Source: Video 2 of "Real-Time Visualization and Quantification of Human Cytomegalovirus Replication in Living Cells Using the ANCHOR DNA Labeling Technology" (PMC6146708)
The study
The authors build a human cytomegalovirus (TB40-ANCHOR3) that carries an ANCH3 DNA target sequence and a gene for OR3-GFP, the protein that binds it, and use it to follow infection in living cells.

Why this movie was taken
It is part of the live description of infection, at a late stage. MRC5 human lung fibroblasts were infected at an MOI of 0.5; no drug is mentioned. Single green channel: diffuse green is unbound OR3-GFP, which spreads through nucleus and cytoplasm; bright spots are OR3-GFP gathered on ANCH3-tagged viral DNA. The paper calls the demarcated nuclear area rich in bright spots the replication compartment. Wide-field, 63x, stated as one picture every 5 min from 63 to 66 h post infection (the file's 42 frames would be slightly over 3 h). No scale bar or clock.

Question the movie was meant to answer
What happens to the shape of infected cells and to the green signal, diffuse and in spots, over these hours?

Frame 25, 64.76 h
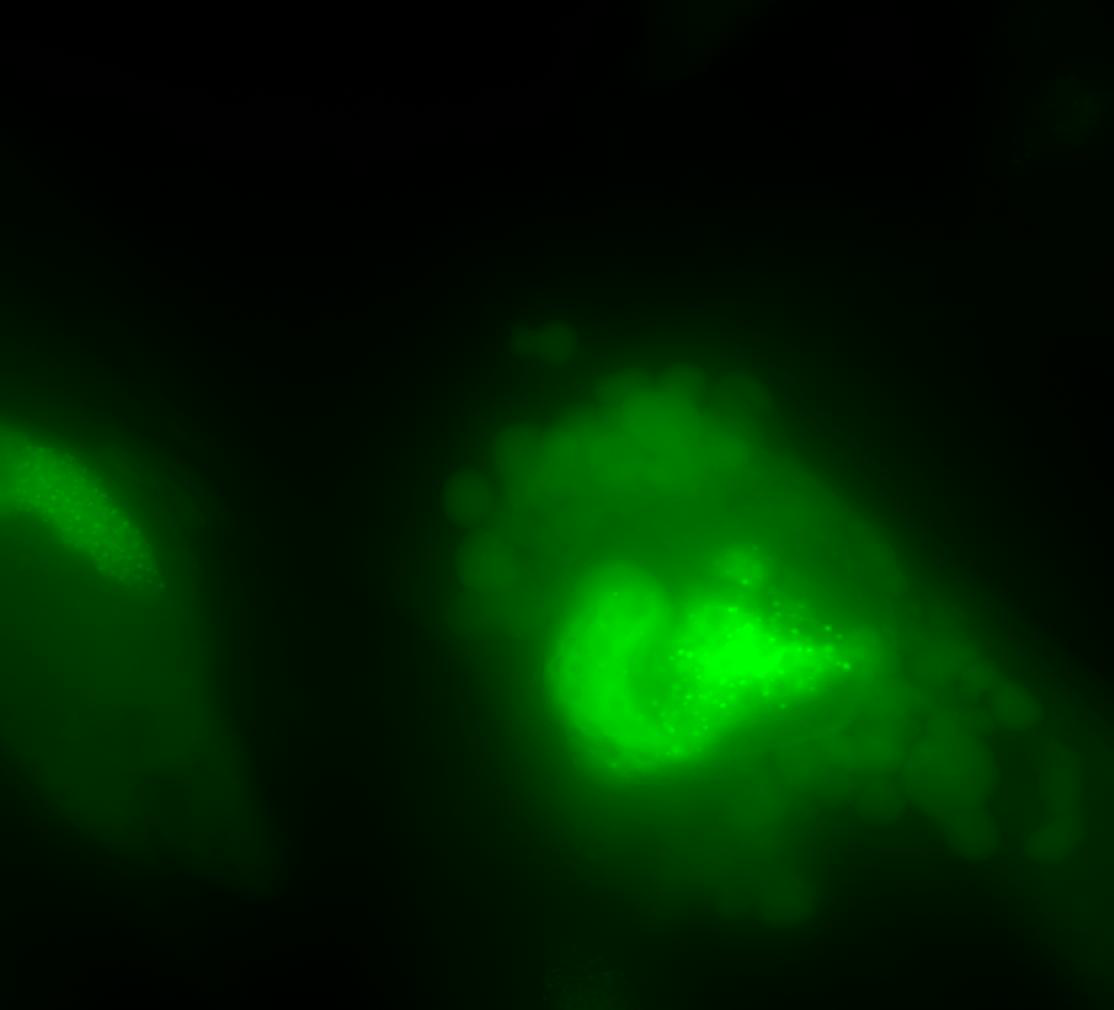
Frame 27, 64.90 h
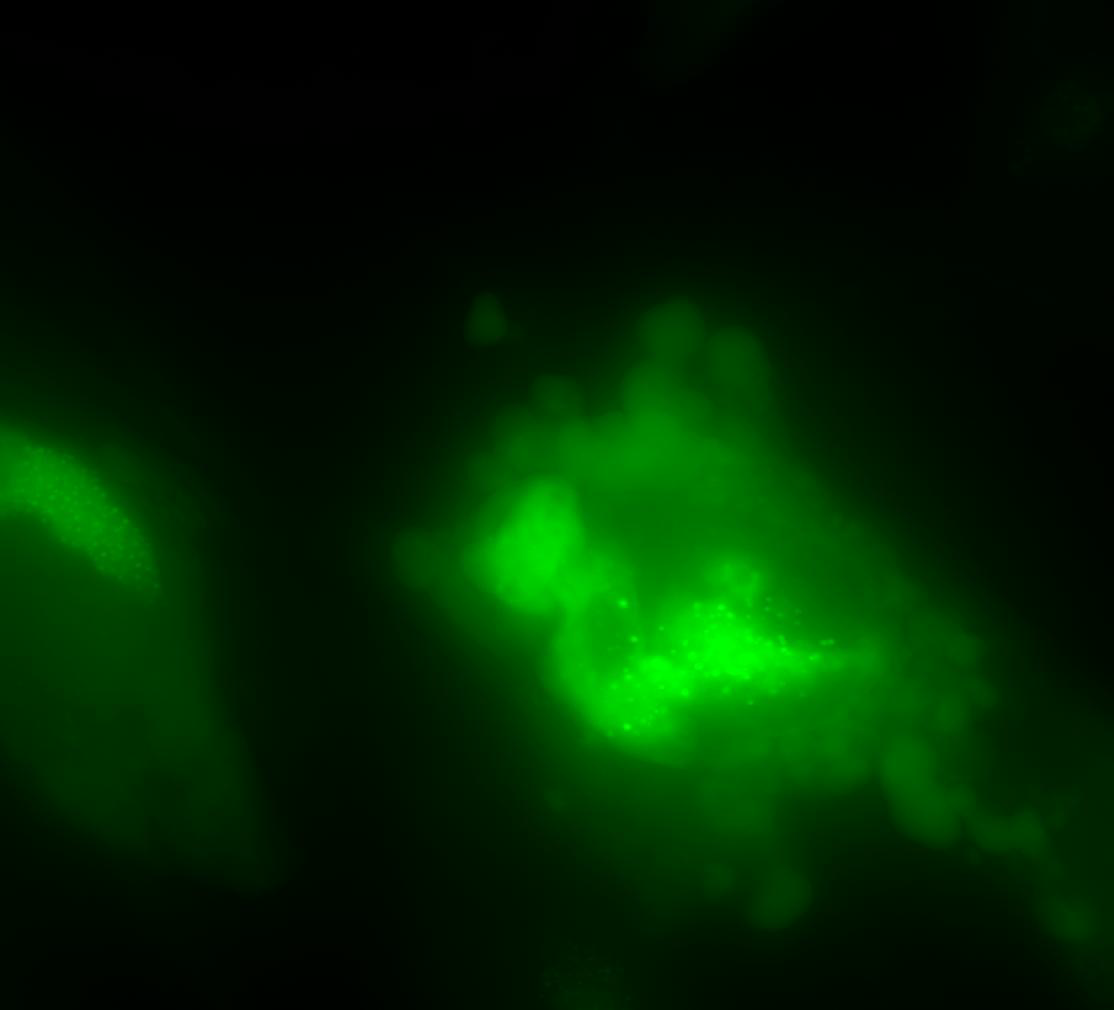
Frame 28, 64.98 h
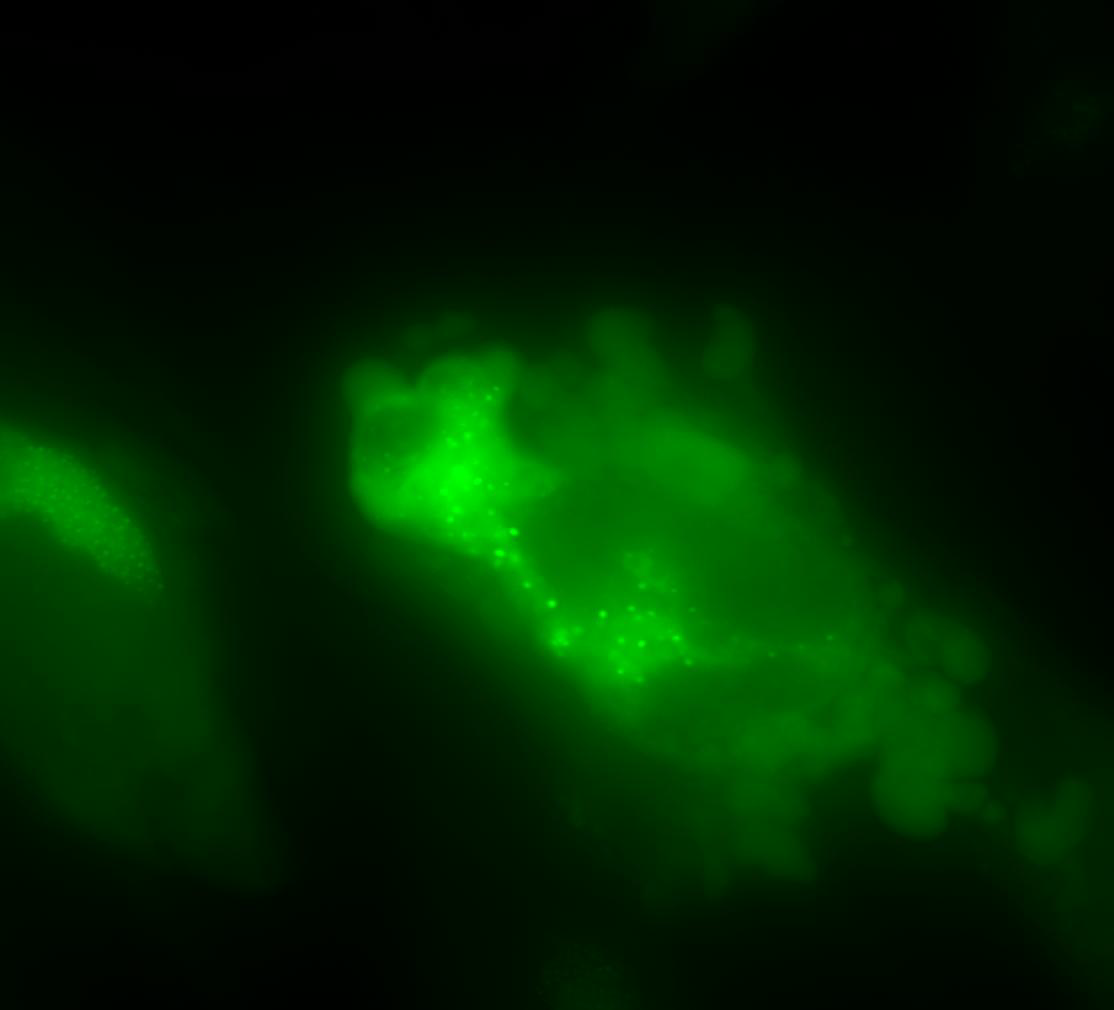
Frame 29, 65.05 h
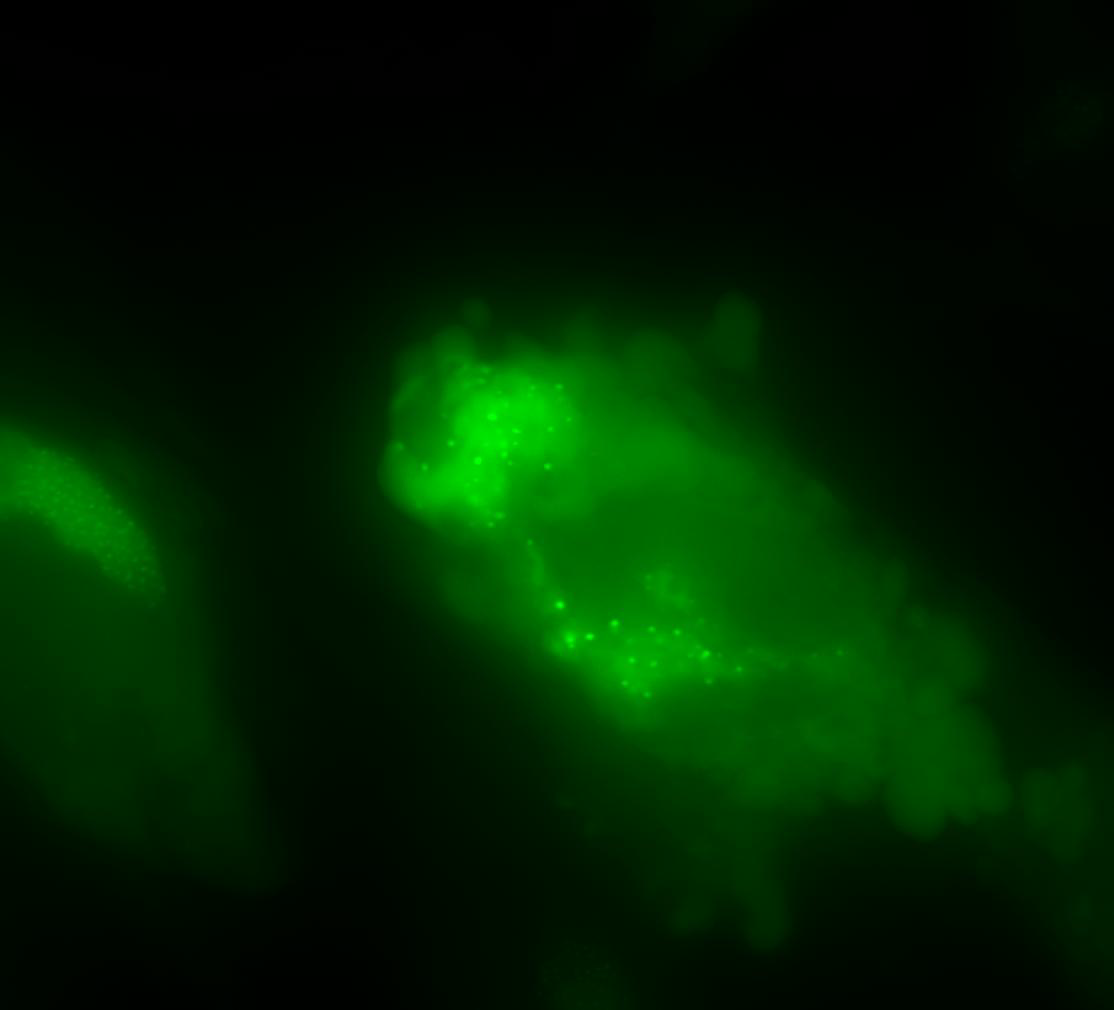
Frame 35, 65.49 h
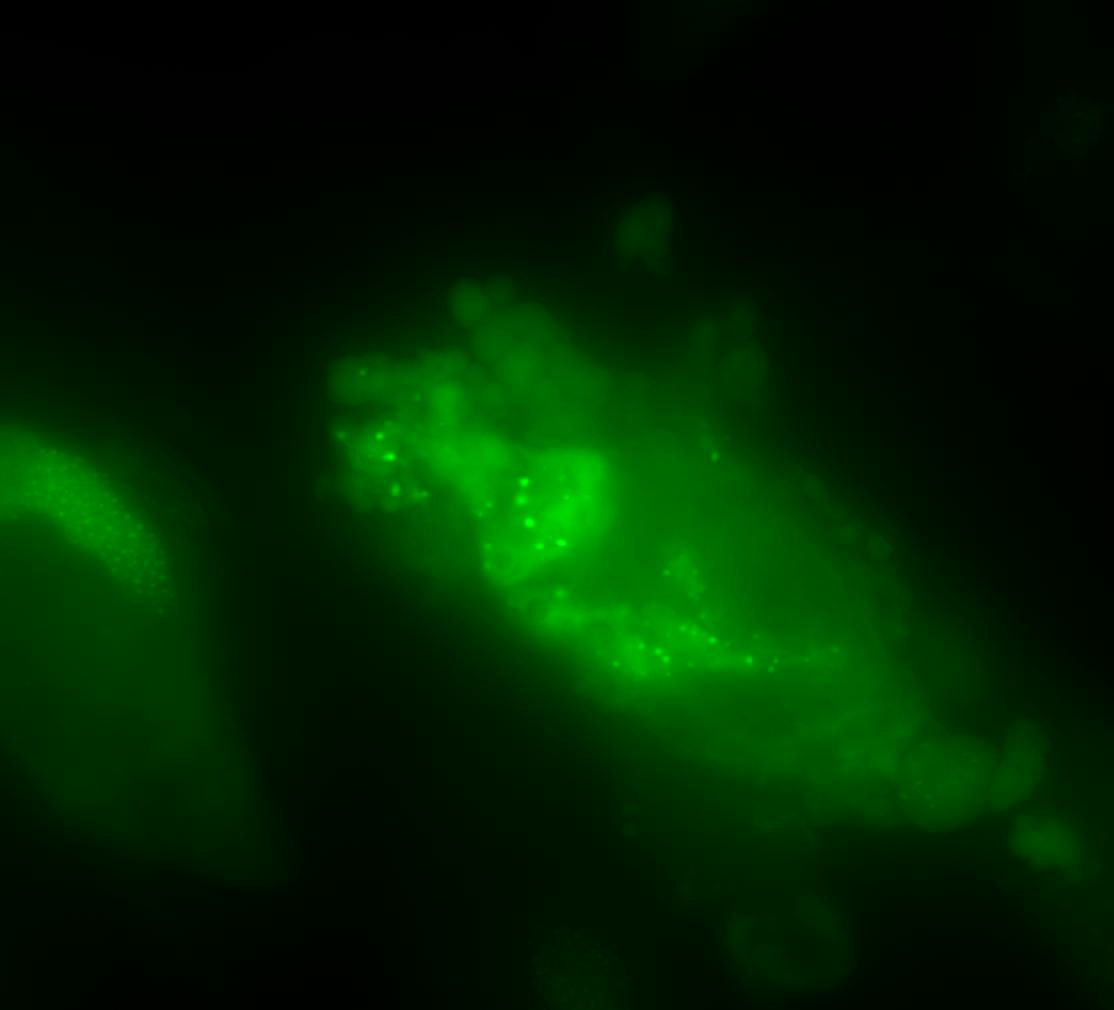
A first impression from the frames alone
Hundreds of fine spots give way to a few coarse, bright ones, a change concentrated within about half an hour of nuclear break-up. Frames: the domain is packed with fine grains up to 64.0 h. Spots are coarser and well separated from 64.76-64.98 h, and the final remnants hold only dozens. Scatter alone should spread spots out, not reduce and enlarge them. Inference: genomes may coalesce, most may lose OR3-GFP or be cut by nucleases, or only genomes with high OR3 occupancy may stand out once free protein leaves. The survivors could be a distinct class, such as concatemers or clusters. Saturation and focus prevent a count here.

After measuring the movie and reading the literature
Viral DNA spots brighten as infected cells collapse
In the two dying cytomegalovirus-infected cells where it could be measured, the fluorescent dots marking viral DNA became roughly two to three times stronger as the cell blebbed and shrank, before it broke up; the claimed drop from hundreds of dots to a few could not be shown.

The first reader saw hundreds of fine viral DNA grains become a few coarse, bright ones around nuclear break-up. The number claim fails first: it needs z-stacks. Half the nucleus is out of focus early, so its spots are invisible, and saturation hides the core midway. Resolved spots number about 70-105 in one domain before and 61-79 in all remnants after. No fall was established in either of two measurable cells.

The brightening holds in 2 of 2 measurable dying cells. In the main cell, spots of the in-focus domain never exceed a score of about 17 in sampled frames before collapse, while later remnants hold spots of 40-57, and broader. Planted late spots are recovered in most trials in the in-focus domain. Strong spots accumulate from 64.24 h, when the nucleus contracts, about 45 minutes before it breaks; the largest step is at break-up.

In file 4, an unsaturated cell shows spots about 2.4 times stronger within 20 minutes as blebs appear, inside a coherent domain. They do not widen, and blurring the bright frame to match the weak one gives the wrong width, so 'coarser' is seen in only one cell. Local haze rises only 1.2-fold meanwhile.

Several measurements weaken this. The rise begins at a frame where the neighbour dims and softens slightly. The neighbour later drifts up 5-9%. Divided by drifting neighbour cytoplasm, the peak is only 1.4 times the highest earlier value. A nucleus-only count in that cell drops modestly, from about 82 to 57-72, while a wider box does not. After four bright frames the body saturates and blurs, so persistence is unknown.

I favour contraction that packs genomes together or loads more protein onto them, then dispersal that makes bright spots conspicuous. That cause is untested: no merger can be followed at five-minute steps and there is no DNA label. Focus change is the strongest rival. Survival of a distinct class is unsupported but not excluded.

The paper describes blebbing and scraps, and reads brighter spots in intact cells as several genomes, but none of its text or figures viewed measures spots through death. The nearest paper opened describes nuclear collapse in this death without chromatin condensation (PMC2528007). What is left as new is a brightening of tagged-genome spots before rupture, in two cells, one focal plane, compressed video: a modest lead.

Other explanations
1. Focus and depth change as the cell rounds up. For: lower domain out of focus early, and the upper-left remnant seems to derive from it; focus or exposure dip at onset in file 4. Against: spot scale argues the other way in both cells; the upper domain's own spots strengthen from frame 18. About 25% as main cause; likely contributor to late counts.
2. Unveiling by loss of free OR3-GFP. For: local background falls from about 235 to 170-185 in the strip at break-up. Against: an additive veil does not lower LoG scores, and brightening begins while haze rises (199 to 240 in the main cell; 163 to 197 in file 4). Compression or non-linear display could add some. About 10%.
3. Crowding hides bright spots early. Simulated crowding left the median peak at 0.89-1.00 of an isolated spot and raised maxima, while undercounting spots. About 5%.
4. Most genomes lost to nuclease or unbinding, survivors a distinct class. Predicts a falling number, not shown. In file 4 nucleus-only peaks >2.5 did go from about 81-83 to 57-72, but a wider box gave 85 to 99-112 with bleb edges included, so a modest fall is not excluded. About 10%.
5. True coalescence (sub-case of the best explanation, about 20%). Summed strength was about 3,300-3,650 in one domain before and 8,800-10,350 in all remnants after; fits conserved material only if the unresolved domain held as much or more, so weak. In file 4 the same sum rose from about 1,000-1,200 to 1,160-1,510, roughly conserved but not decisive.

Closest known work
Nearest: PMC2528007 (opened by keyword). CMV-infected cells die by caspase-independent fragmentation with nuclear distortion, shrinkage, collapse and loss of Hoechst DNA, without chromatin condensation. Same: death form and nuclear collapse. Left as new: in living cells, stronger tagged-genome spots before the compartment breaks (2 cells). Its lack of chromatin condensation does not favour a simple chromatin-compaction cause.
PMC6146703 (opened by keyword): ANCHOR adenovirus; genome signal 'collapsed upon cell disintegration', late concentration in ViPR bodies, OR3-GFP recovers on genomes in about 53 s. Same tag; reports loss of signal rather than brightening.
PMC11574006 (opened by keyword): squeezed nuclei show fusion and new formation of nuclear condensates. Uninfected, no viral DNA.
PMC8877148 (opened by keyword): tagged Marek's virus genomes; dotted structures nearly fixed in live compartments; nothing on lysis-stage spots in the passages read.
PMC7760631, PMC11581439, PMC8924372: search results only.

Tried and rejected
Fixed-threshold counting as a test of 'hundreds to few': rejected, crowding and half the nucleus out of focus. Crowding: simulated, insufficient. Pure defocus: wrong spot width. Exposure: neighbour-normalised in the main film; in file 4 there is an exposure step at frame 8, so only frames 8 on compare directly, and the cytoplasm normaliser drifts and weakens the effect. Summed strength as merger test: inconclusive. File 4 after frame 44: saturated and blurred. File 4 right cell, files 2 and 5: saturated, too slow or unresolved. Seven searches and four outside papers gave no report of the effect.

